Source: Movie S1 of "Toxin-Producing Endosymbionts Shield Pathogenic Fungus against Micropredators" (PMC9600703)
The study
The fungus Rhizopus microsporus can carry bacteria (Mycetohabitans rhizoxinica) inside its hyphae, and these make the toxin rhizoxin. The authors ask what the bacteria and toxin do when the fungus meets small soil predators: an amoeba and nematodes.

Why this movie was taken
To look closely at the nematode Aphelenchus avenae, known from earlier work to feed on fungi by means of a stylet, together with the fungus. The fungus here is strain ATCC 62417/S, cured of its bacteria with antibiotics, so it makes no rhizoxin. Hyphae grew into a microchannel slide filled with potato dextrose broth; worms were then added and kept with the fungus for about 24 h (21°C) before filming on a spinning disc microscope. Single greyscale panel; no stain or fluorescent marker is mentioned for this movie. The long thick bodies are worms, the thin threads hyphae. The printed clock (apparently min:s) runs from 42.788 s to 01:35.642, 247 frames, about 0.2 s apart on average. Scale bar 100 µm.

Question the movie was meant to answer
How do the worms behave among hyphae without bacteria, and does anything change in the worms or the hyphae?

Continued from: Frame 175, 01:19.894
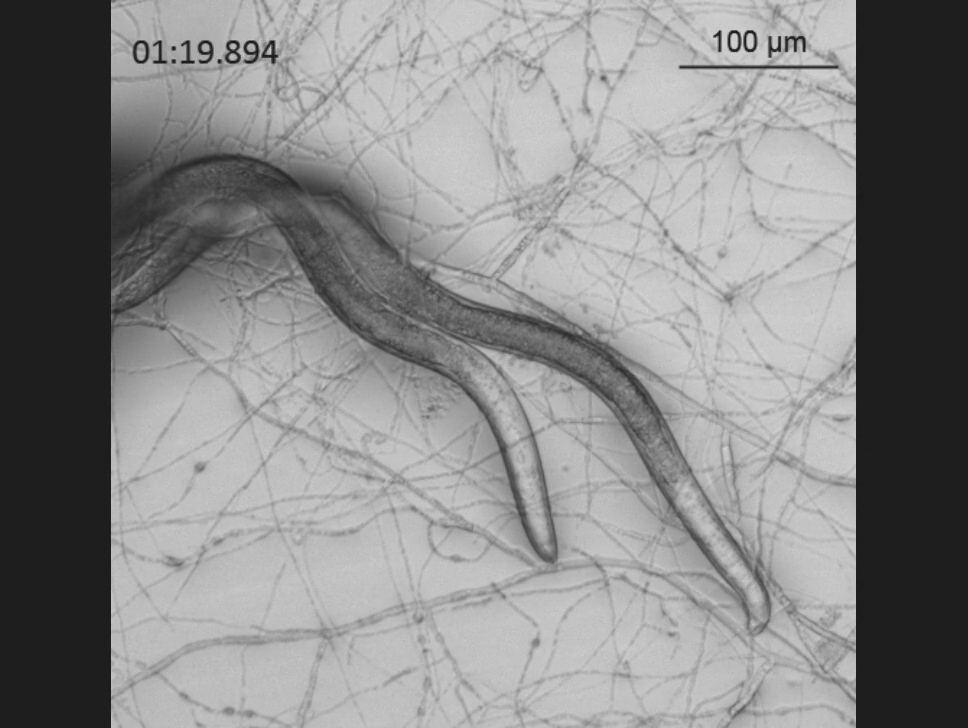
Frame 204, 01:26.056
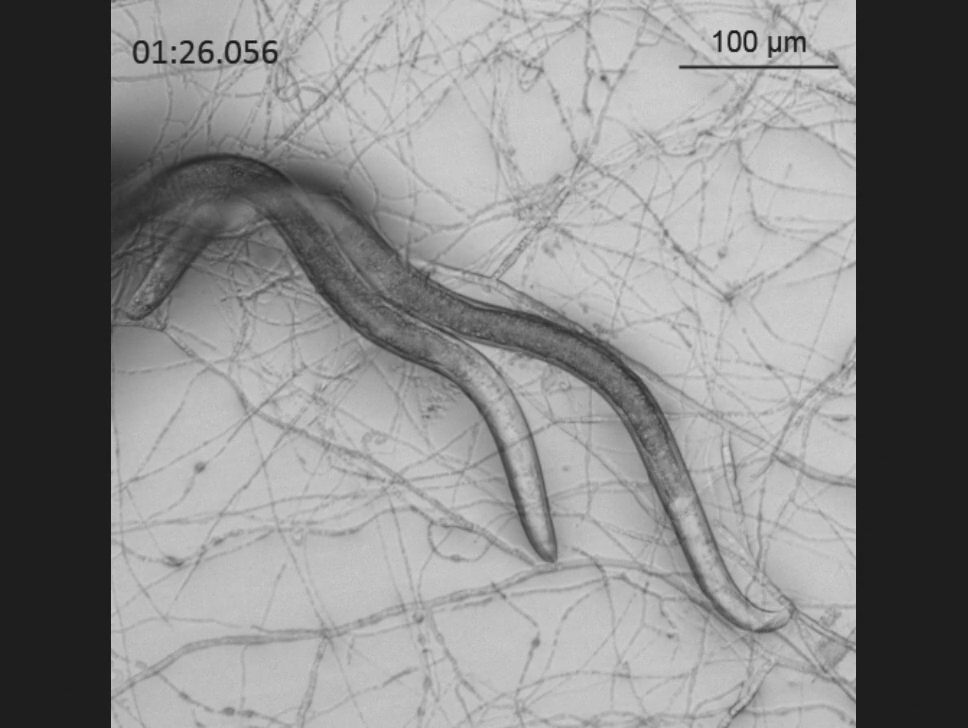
The second worm has ended its quiet hold and resumed searching, this time on the hyphae to its outer side. Its lips stay within a few micrometres of the same spot for about three more seconds, making a contact of roughly eight. Within the next second the hook opens and the lips leave by about 20 µm, then the head curls outward to the segmented hypha it had passed over earlier. The hypha it left shows no leak or new patch there, so that hold was more likely a probe or rest than a meal.

In the final second the lips barely shift while the neck bend deepens and the front of the intestine gains several micrometres. The trunk is probably pushing forward against a head held in place, either by lip contact or by muscle tone. The rear body end slides inward by at least 15 µm in that same second, which supports it being this worm's tail, though overlap still hides the connection.

The first worm's meal is tapering off. Its head is still in place and its bulb still flickers weakly, but flow to its lips drops from about 8 to 3 µm/s by the end.

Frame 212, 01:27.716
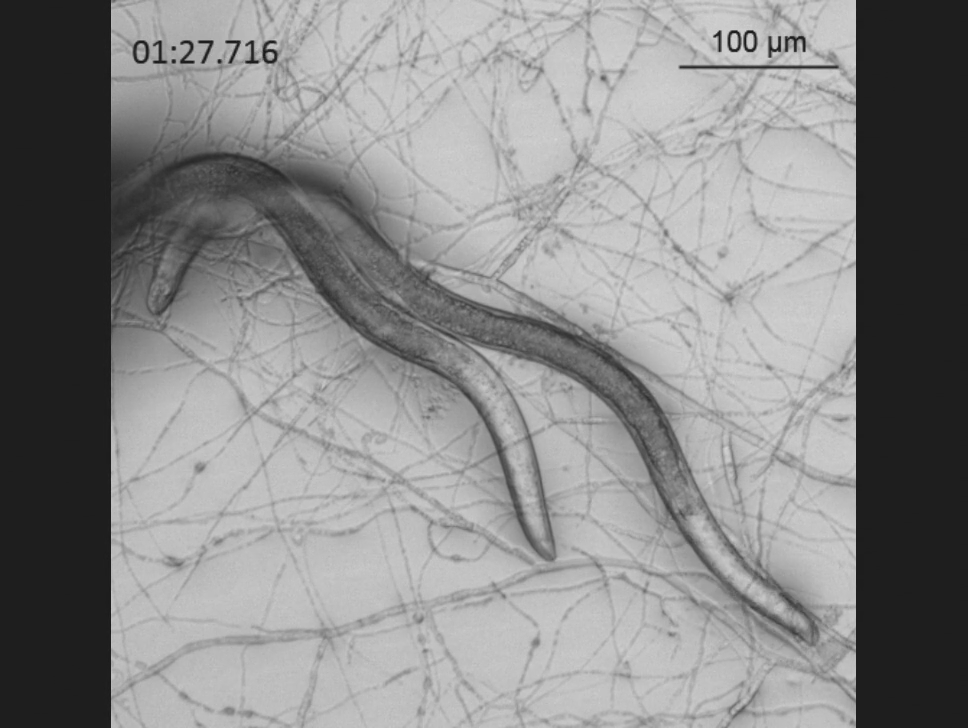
The second worm is crawling forward again and straightening its head along the hyphae it was curled against. The outward hook opens gradually over the first second. The neck then straightens quickly, carrying the lips about 20–25 µm onward, probably as muscle on the inner side of the hook relaxes and the opposite side shortens. The front of the intestine gains roughly 10–15 µm, so trunk propulsion contributes alongside head bending.

The rear body end slides inward by a similar distance while the first worm's trunk stays in place. This matched timing strengthens the view that it is the second worm's tail, although an overlapped third animal is not excluded. The brief hold of the lips has ended, which fits sampling better than a meal. The head tip darkens and blurs, probably tilting out of focus, so a stylet thrust could be missed.

The first worm keeps its lips on the punctured hypha, but the contents beside them have almost stopped moving and its neck starts to shift slightly. The meal is probably ending, either because pumping has ceased or because the hypha now yields little.

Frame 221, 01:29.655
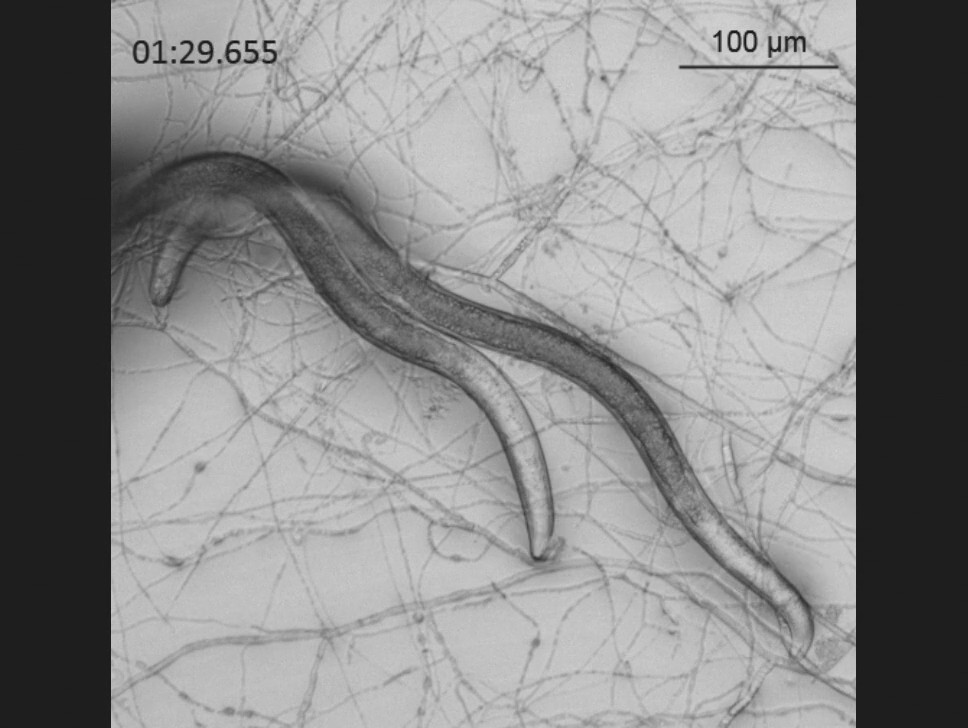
The first worm has ended its meal and pulled out, and the punctured hypha spills cytoplasm. Its head lifts over the last half second; in one frame a thin dark process a few micrometres long links the lips to the hypha, probably the stylet or a strand of contents being drawn out. About 0.2 s later the tip has jerked sideways and a curled granular plume, absent just before, stands beside the lips over open medium. In the hypha, contents that had almost stopped lurch toward the hole. Residual turgor probably drives them out once the stylet no longer plugs it. Material regurgitated by the worm could contribute, but it would not explain the movement inside the hypha. Expelled gut waste is ruled out, because the bulb has shown this end to be the head.

The second worm keeps crawling as it curls its head the opposite way. Over the first second its lips turn down onto the hyphae ahead, probably as muscle on the inner side of the new hook shortens, and they then stay nearby while the hook deepens. The front of its intestine gains about 10 µm, and the rear body end draws in by about 5 µm, again consistent with its being this worm's tail.

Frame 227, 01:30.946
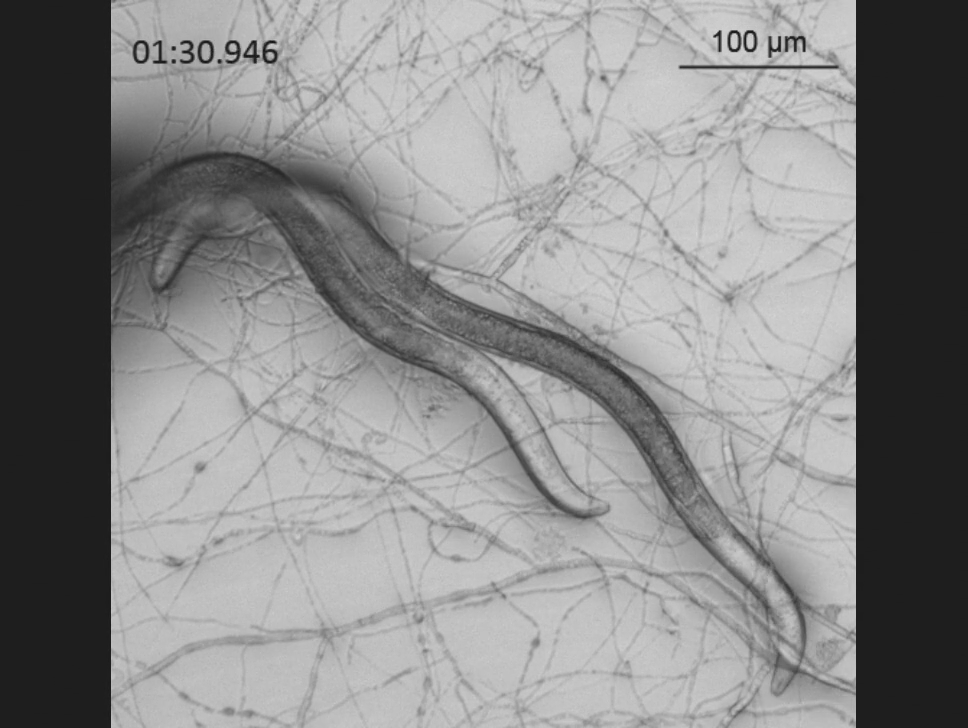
The first worm leaves its meal, and the wound it made closes within about a second. Its head swings about 50 µm toward its neighbour, mostly within 0.9 s, as the neck curves progressively, probably through muscle shortening on the neighbour's side; then the tip only makes small adjustments.

Behind it the plume lies as a granular patch roughly 20 µm across above the puncture. In the first half second contents in the hypha rush toward the hole at roughly 40 µm/s, faster than during feeding. They then pass the site instead of converging on it: material approaches at about 10 µm/s on one side and moves away at a similar speed on the other, as it did far more slowly before the puncture. The wound is therefore no longer a drain, so it has probably been plugged by coagulated cytoplasm or closed by the wall. The patch is best read as leaked cytoplasm, and the hypha keeps its shape.

The second worm crawls on, its lips sliding about 25 µm past the hyphae as its hook opens. Its presumed tail draws in by about 10 µm.

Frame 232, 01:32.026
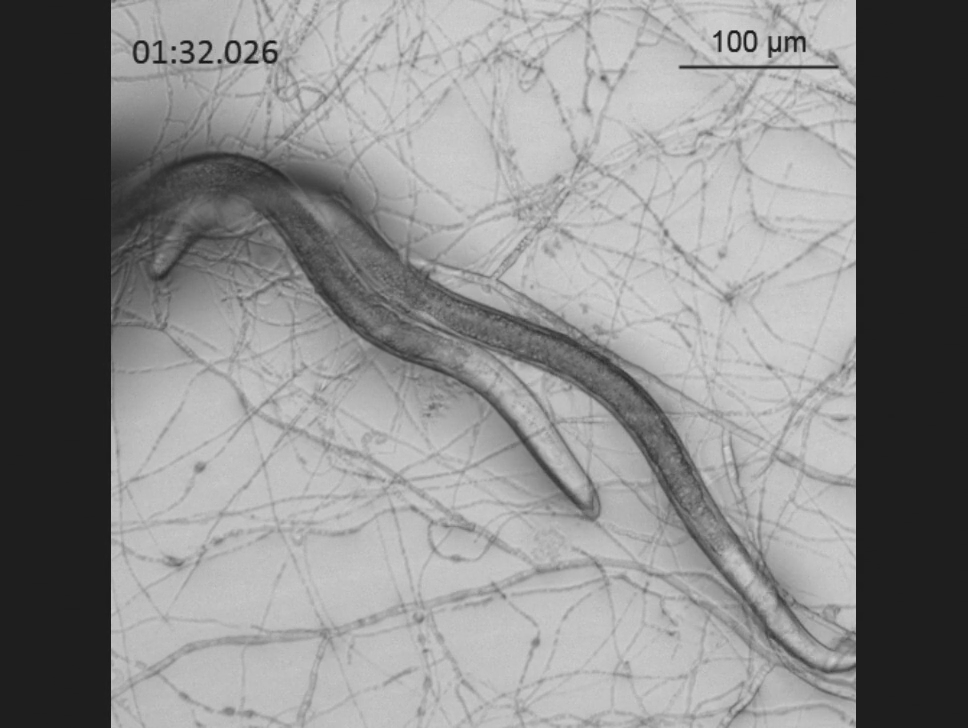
The second worm swings its head across to fresh hyphae as it keeps crawling. Its inward hook unrolls from about 0.2 s on, and by 0.7 s the lips have swept some 50 µm away from its neighbour to the edge of view, where the tip curls again. Muscle on the outer side of the neck probably shortens as the opposite side relaxes. The front of the intestine gains about 10 µm and the presumed tail draws in similarly, so trunk propulsion again extends the reach.

The first worm straightens its neck abruptly midway, turning its tip from its neighbour back toward the hyphae it left, but does not resume contact. Its granular patch persists without growing, and contents in the punctured hypha slow to about 3 µm/s as they pass the site, so the leak has probably sealed and the stirred cytoplasm is settling. Similar granular patches already lay beside the second worm's hyphae and between the two worms, and may mark earlier feeding wounds. The hypha does not collapse.

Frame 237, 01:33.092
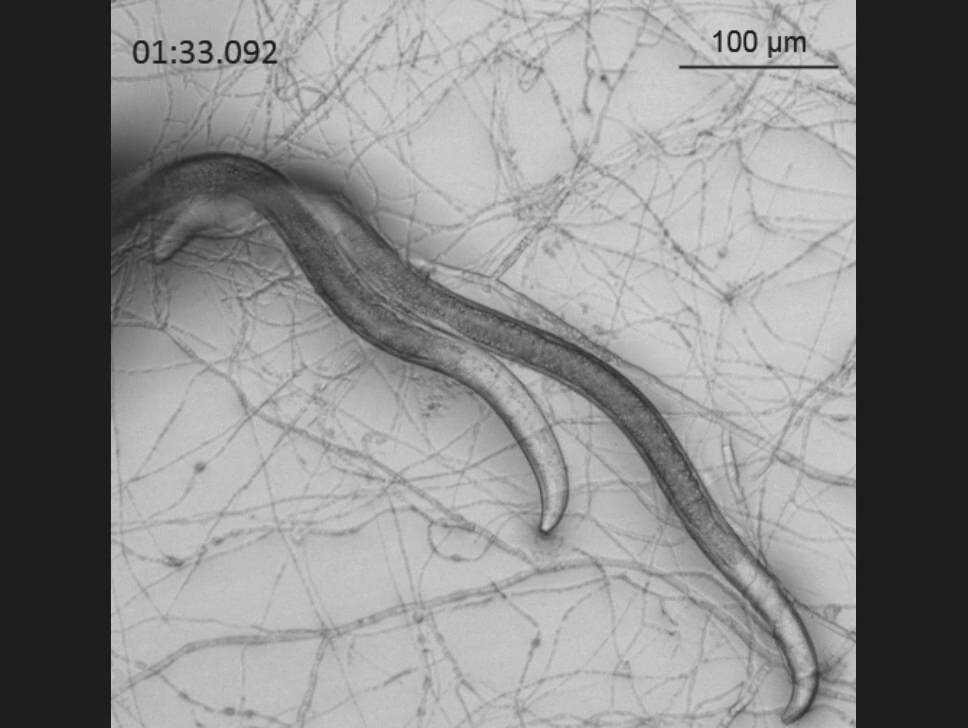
The first worm brings its lips back to the granular patch it left about two seconds ago. Its neck bends away from its neighbour over roughly 0.7 s, carrying the tip about 30 µm to the patch's edge, where it nearly stops. Muscle on the inner side of the curve probably shortens along the whole clear region. The return may be guided by lip chemosensors detecting leaked cytoplasm, but one revisit could be chance. In the last frame the tip darkens and a dark haze appears around it; a downward tilt out of focus is likeliest, though newly released material is possible. No stylet thrust or pumping is resolved.

The second worm reverses its outward sweep: the head holds briefly, then uncurls and swings back about 50 µm, mostly within one frame interval, before hooking inward. Its intestine front advances roughly 10 µm as the presumed tail draws in similarly, so crawling continues. Nearby hyphae show no visible collapse.

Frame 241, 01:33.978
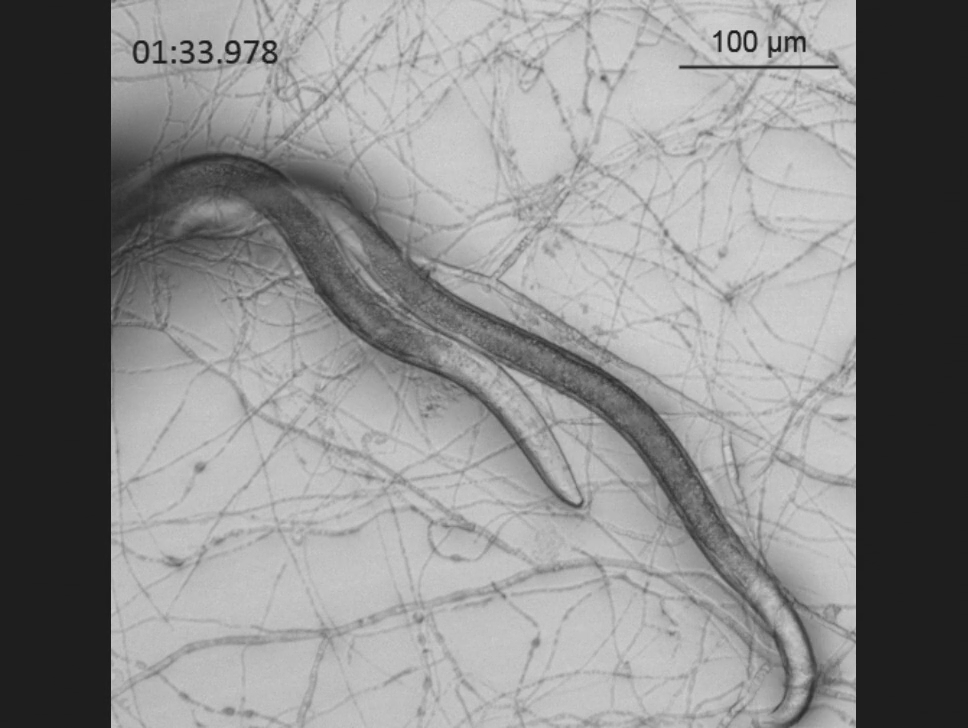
The first worm breaks off its visit to the granular patch and backs away, so it probably sampled the material rather than fed. Its tip barely moves for the first 0.2 s. The neck then straightens, carrying the tip nearly 30 µm toward its neighbour, while the front of the intestine slips back about 10 µm. Muscle on the inner side of the bend probably relaxes as the trunk pulls back slightly, an avoidance-like retreat or simply another foraging swing.

As the tip lifts clear, it sharpens and the dark haze disappears with it, so the haze was a focus effect from the tilted tip, not newly released material. The older patch stays behind, faint and no larger.

The second worm hooks its head more tightly inward while its intestine advances roughly 10 µm. The presumed tail draws in under the bodies as the first worm backs up, strengthening its assignment to the second. No hypha visibly collapses.

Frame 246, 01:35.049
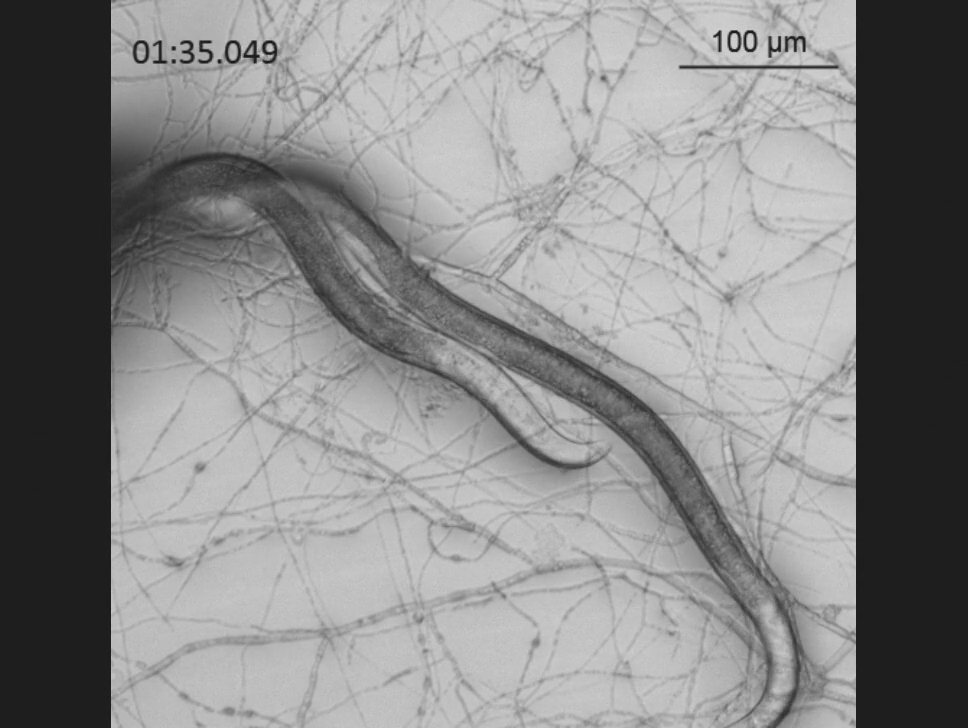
The first worm keeps turning away from the granular patch, curling its head into a tight hook toward its neighbour. The bend builds over about 0.9 s and then nearly holds, carrying the tip some 35 µm, while the front of its intestine barely moves. Muscle on the neighbour's side of the head and neck is probably shortening on its own. With no further backing by the trunk, this looks more like a renewed foraging swing than the avoidance retreat I considered. The tip pales as it curls, probably tilting out of focus, so a stylet thrust could be missed.

The second worm crawls on: its intestine gains roughly 10 µm, its neck swings inward by a similar distance and its lips pass out of view.

The patch stays faint and no larger, and the punctured hypha keeps its outline with its contents now drifting only slowly. After about 50 s, one worm has fed on the bacteria-free, toxin-free hyphae and returned to searching, while the other has sampled several hyphae without a visible meal.

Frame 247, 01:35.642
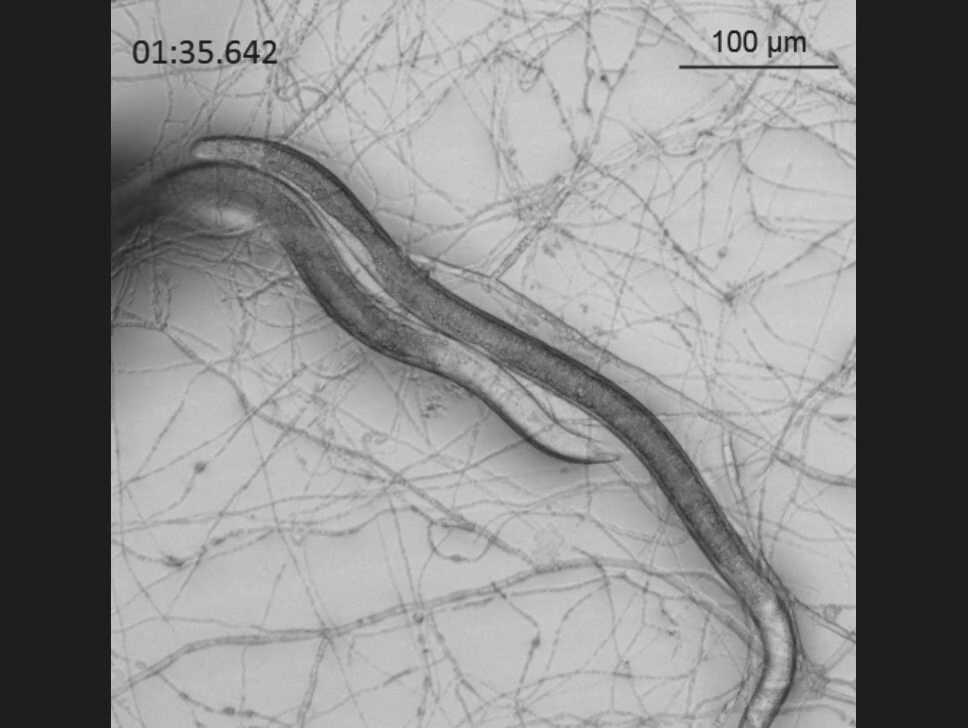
The second worm's tail slips sideways out from beneath its neighbour, settling the question of whose tail it is. The rear end, hidden and blurred under the first worm's trunk 0.6 s earlier, now lies in focus on that trunk's outer side and runs unbroken into the second worm's granular body; no third animal is needed to explain it. Rear body-wall muscle probably lifted it clear, though elastic release from the neighbour's weight could have helped. Its end is bluntly rounded, with a pale stretch of about 40 µm, enough for the short tail of this species (21–28 µm in one population, PMC11206008) and perhaps the rectum. The second worm's longer clear end is therefore its head, as the pumping bulb showed for the first.

The second worm's intestine barely advances while its neck opens slightly. The first worm uncurls its hook, and its tip sharpens and moves about 10 µm.

The granular patch stays unchanged over the puncture and no hypha collapses. Both worms end the movie active and searching, the first after a meal.

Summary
One *Aphelenchus avenae* feeds on a living hypha while a second searches and crawls. The first worm swung its head, then from about 45 s held its lips against a thick hypha. At about 55.4 s the hypha's contents, until then drifting past at about 1 µm/s, ran toward its lips at nearly 20 µm/s on one side and turned back toward them on the other. This marks a puncture acting as a drain. Its median bulb, about 70 µm behind the lips, then began to flicker, as expected of pumping. Flow slowed unevenly and almost stopped by about 01:28, after roughly 300 µm of hyphal contents had moved toward the lips. At about 01:29.4 the worm withdrew, granular cytoplasm spilled into a 20 µm patch, and within about a second the wound stopped acting as a drain. The worm revisited the patch near 01:33 and turned away. The second worm searched, held its lips still for about 8 s (01:14.5–01:23) on the same hypha without visible pumping or loss of flow, and crawled on. Its intestine front advanced about 160 µm, and its tail emerged at 01:35.6.

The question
Answered for these animals. After about 24 h with bacteria-free, toxin-free hyphae, worms still move, search and feed. Feeding rests on flow converging on the lips plus bulb pulsation (50.438 against 01:02.436), and on the spill at withdrawal (01:27.716 against 01:30.946). The stylet itself is at best glimpsed in one frame. The hypha changes inside: its contents are drawn along, leak and then settle, but its wall neither collapses nor breaks visibly and it does not look empty. No worm shows paralysis or illness within 53 s. With no toxin-producing fungus for comparison, this is a baseline and cannot show what bacteria or rhizoxin change.

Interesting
1. One puncture draws cytoplasm from far along the hypha, because few cross-walls stand in the way. The flow is well supported; how much is suction and how much the hypha's own turgor is unknown. Filming the bulb fast enough to count strokes while tracking vacuole speed, in hyphae of altered turgor, would separate them.

2. The wound apparently seals within about a second, limiting the loss. Confidence is moderate: contents pass the site rather than converge, and the patch stops growing, but no plug is clearly resolved. Fluorescent cytoplasm would show it. Similar granular patches present from the start may mark earlier meals.

3. The first worm leaves only after flow has almost stopped, which could mean that falling yield ends a meal. Confidence is low, since this happened once and its neighbour's tail was also drawing in against it. Timing many meals against flow, in isolated and touching worms, would test it.

